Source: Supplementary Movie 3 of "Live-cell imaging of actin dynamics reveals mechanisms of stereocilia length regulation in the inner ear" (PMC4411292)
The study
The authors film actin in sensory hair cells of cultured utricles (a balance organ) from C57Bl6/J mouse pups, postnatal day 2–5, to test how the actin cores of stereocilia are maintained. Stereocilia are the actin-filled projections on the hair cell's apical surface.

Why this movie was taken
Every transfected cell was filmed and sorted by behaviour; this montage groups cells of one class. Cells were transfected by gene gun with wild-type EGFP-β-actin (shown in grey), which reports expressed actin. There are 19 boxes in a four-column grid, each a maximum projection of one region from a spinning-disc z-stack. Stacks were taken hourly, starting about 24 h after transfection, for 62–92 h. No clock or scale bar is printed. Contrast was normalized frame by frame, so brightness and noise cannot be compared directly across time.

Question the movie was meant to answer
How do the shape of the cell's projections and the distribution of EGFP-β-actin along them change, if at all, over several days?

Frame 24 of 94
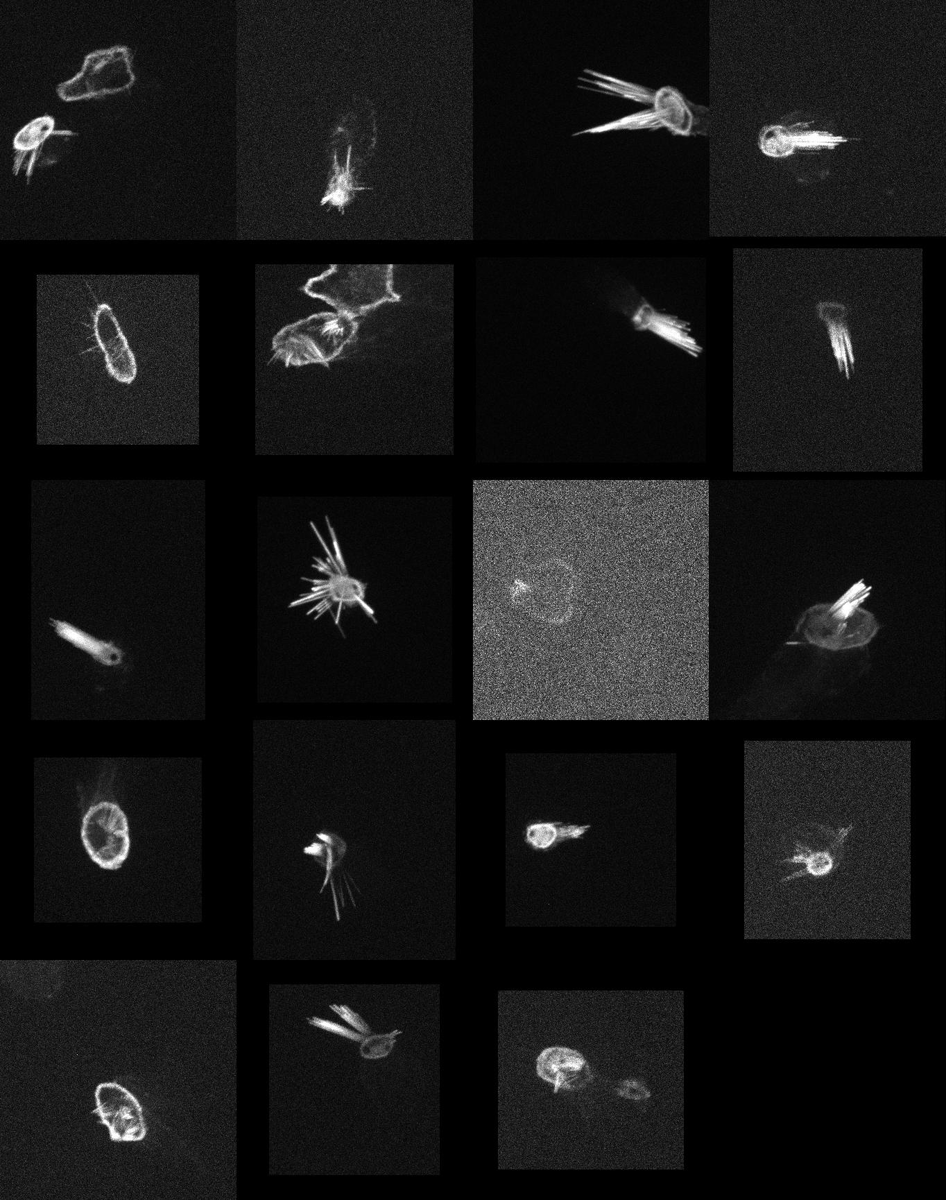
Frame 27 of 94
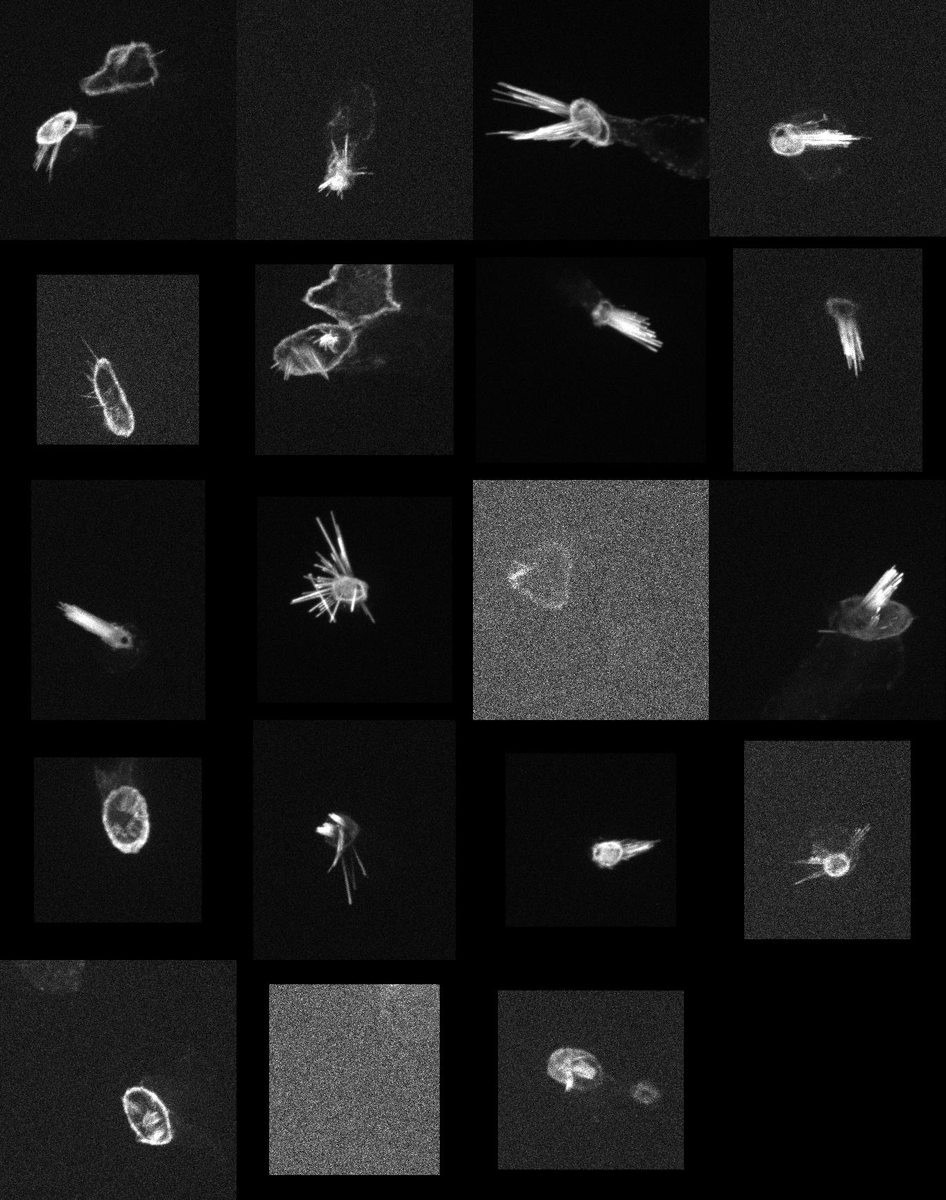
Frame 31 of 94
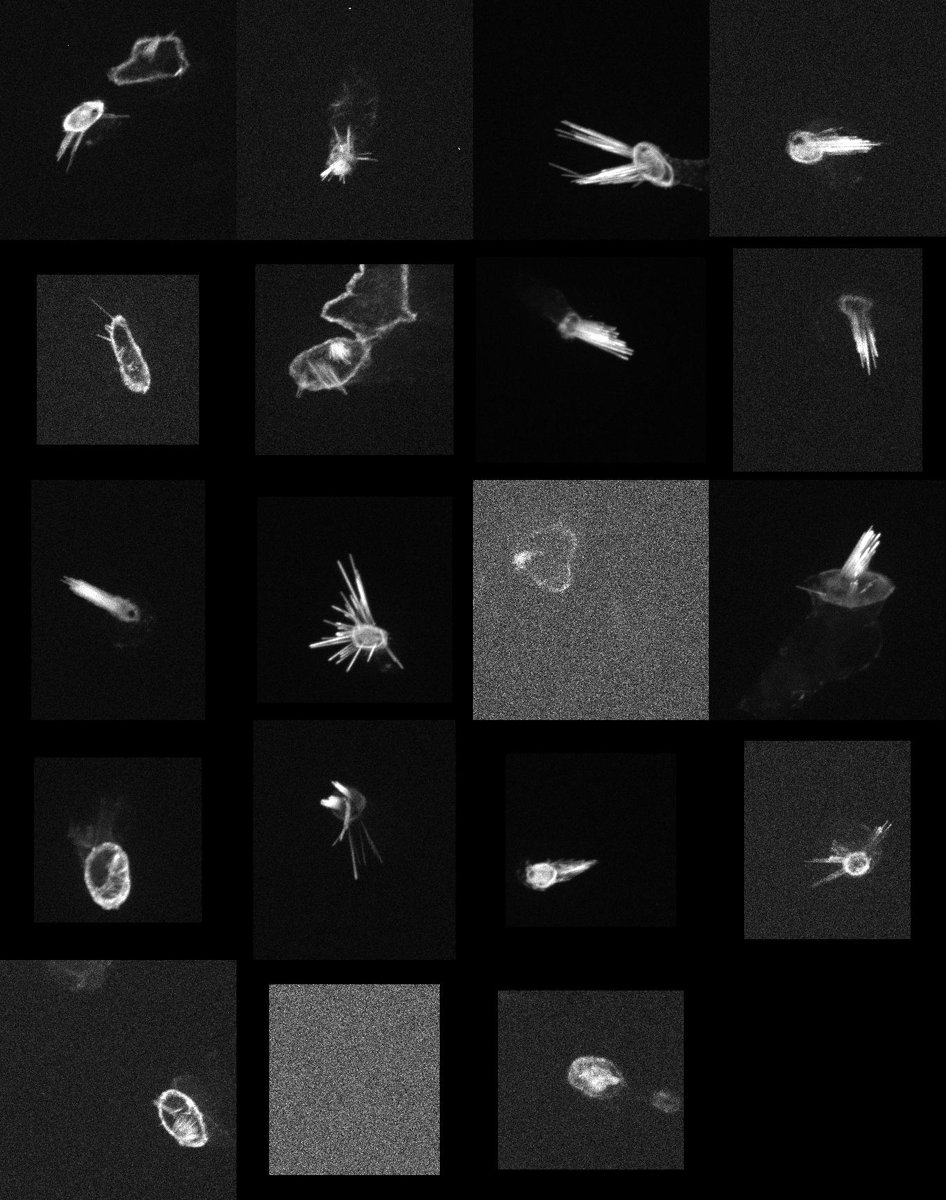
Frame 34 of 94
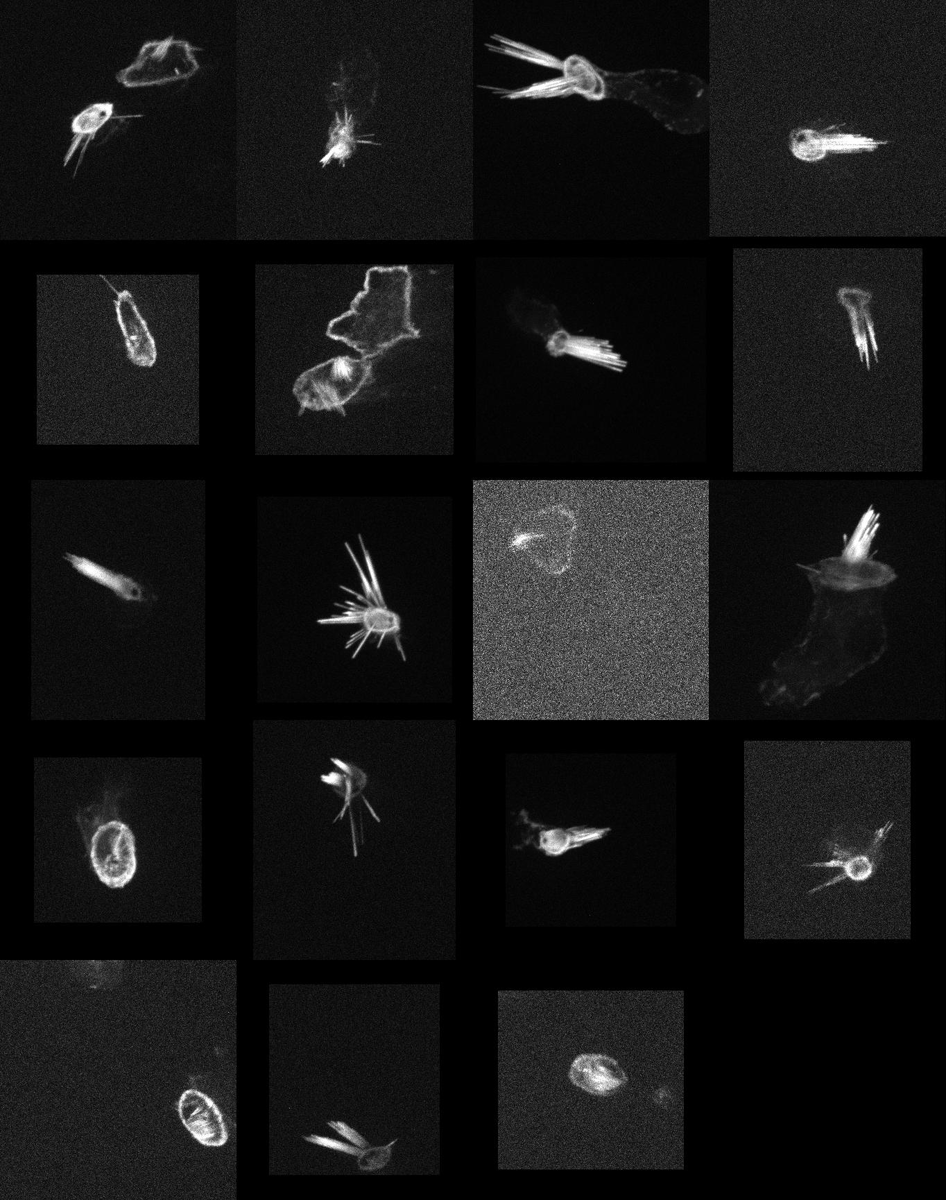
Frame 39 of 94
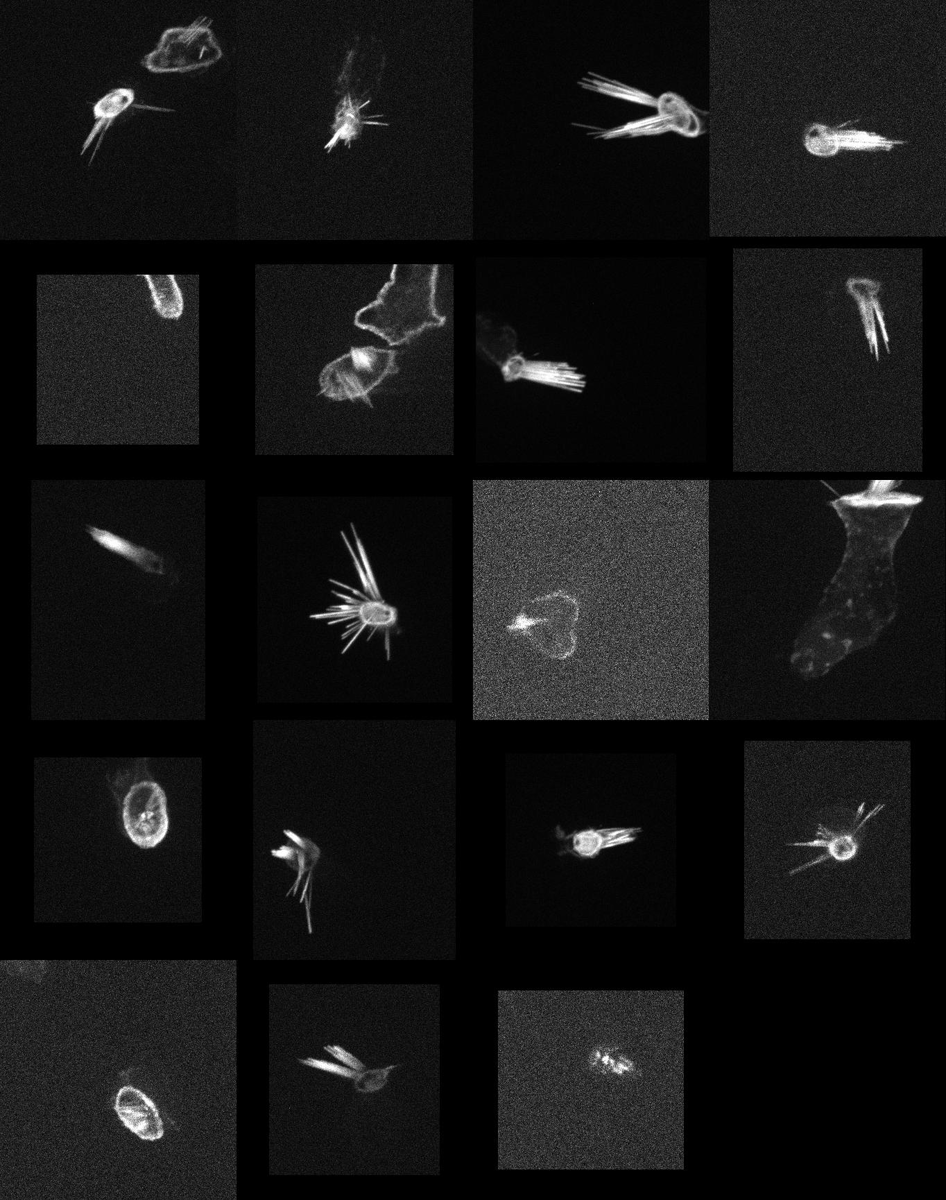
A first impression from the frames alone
A cell with only cortical actin builds a bundle-like tuft within the recording. Seen: the apex has only a rim and streaks up to about frame 20. A compact tuft appears at 22-24, densifies to 39, becomes a pointed wedge by 43-46, and then parallel bars projecting past the rim by 53-61. Established: stereocilia arise from microvillus-like protrusions, and hair cells are still being added at this age. Inference: this may be a hair bundle made from the start with every subunit pool labelled, so it could show where subunits enter during initiation, which the older bundles cannot. Leaning of the shafts could account for part of the lengthening.

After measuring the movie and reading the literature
A new hair bundle forms on camera
One inner-ear cell gathers loose actin filaments into a tuft that comes to look like a hair bundle over about 40 hours, which is the process the authors chose these cells to show; the same cell also carries a second, weaker brush pointing nearly the opposite way.

What could not be tested. Maximum projections give no 3D length, and the cell carries no hair-cell or kinocilium marker. Growth versus leaning, and cell identity, are therefore inferred.

What is seen, in 1 cell. The lobed cell in row 2, box 2 builds a tuft on camera. At frame 18 the site holds faint streaks; at 19-21 a spray of separate filaments appears; by 26 it is compact, by 44 a wedge, by 56-62 parallel bars leaving the rim. Peak signal at the site rises 2.5-fold between frames 18 and 26 with steady foreground, so contrast scaling is not the cause. Projected length goes from 20-25 pixels (frames 22-40) to 41-43 (56-62). The earlier diffuse streaks measured 27-32, and alignment was 0.51 at frame 18 before dipping to 0.16 and rising to 0.65, so neither trend is monotonic.

A second view. The same cell is Supplementary Movie 2, row 5 box 3, matched at 0.92-0.97 in five of six frames tested. The tuft starts at the same frame. The two share raw stacks, and the field shifts at frames 18-19 in both, so this is only weak evidence against an old bundle coming into view; better evidence is that signal rises after the shift. Movie 2 also shows spikes and filaments from frame 1, so the cell did not begin with only cortical actin.

Meaning. Formation of a new hair bundle from microvilli is the best reading (about 75%), with leaning probably adding to the late lengthening. Abnormal actin bundles in a supporting or injured cell remain possible. The idea that the cell reveals where subunits enter is not supported: endogenous actin is unlabelled and the shaft is labelled along its length.

Novelty. None for the main claim. These montages are the authors' 'stereociliogenesis' class; the text reports stereocilia forming de novo from microvilli with uniform label, and Fig. 1c measures another cell from bare rim to 8.4 um. Fixed cochlear work gives the same order of steps. In Movie 2, 1 of 7 hand-picked boxes clearly repeats it.

What is left. A second brush, missed by the first reader, points 148-165 degrees from the first at four frames. It was already streaks at frame 18-20 and hardly lengthens by measurement (35 to 40 pixels), so its growth is a visual impression. It may be a bipolar bundle, damage, overexpression, or remnant spikes. Because this cell is in both montages, boxes are not all independent cells; whether the published 44 is affected cannot be told. Raw stacks and marker staining would decide.

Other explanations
1. An existing bundle tilting or drifting into view (about 8% as the whole account; about 70% that tilt contributes). For: compact and bright at 32-36 before lengthening, and the field shifts at 18-19, just at onset. Against: begins as separate fine filaments, and the signal rises after the shift, not at it. The two projections share raw stacks, so they only weakly exclude it.
2. Abnormal actin bundles or enlarged microvilli in a supporting or injured cell overexpressing EGFP-actin (about 14%). For: large lobed outline, two opposed brushes, no markers; Fig. 3c shows actin rods on a large outlined cell classed as damaged. Against: ordered parallel shafts and the authors' classification.
3. Two cells overlapping in projection (about 3%). Against: one outline encloses both brushes in the main-movie frames viewed. Not excluded in depth; in Movie 2 frames 42-44 part of the outline is missing.
4. Contrast scaling: rejected, as shape changes while foreground median is stable.

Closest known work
PMC4411292 (source, opened) is the nearest: same phenomenon, same recording class, same conclusion. Left as new: only the undescribed second brush of one cell.
PMC13739671 (opened, passages): fixed mouse cochlea; microvillar lawn, blooming, thickening near the kinocilium, then proto-stereocilia. Same order of steps; cochlear, not live.
PMC7535933 (opened, passages): live embryonic utricle with labelled centrioles; polarity set before the staircase. Different label.
PMC3462194 (opened, passages): biolistic transfection and bundle damage; bears on rival 2.
PMC6602158 (abstract only): postnatally generated utricular hair cells have short bundles.
PMC5386298 (abstract only): SorCS2-locus mutant with severe bundle defects.

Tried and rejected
Automatic segmentation merged the cell with its neighbour until about frame 49 and was discarded. Full-box matching between montages failed because crops differ; a tight crop worked; a forced 0.8 scale scored at most 0.75. No other repeated box exceeded 0.87. Some main-movie boxes in the comparison sheet were badly cropped and were not used for counting. Searches for two-bundle or ectopic-bundle nascent hair cells found no live precedent in titles and abstracts.

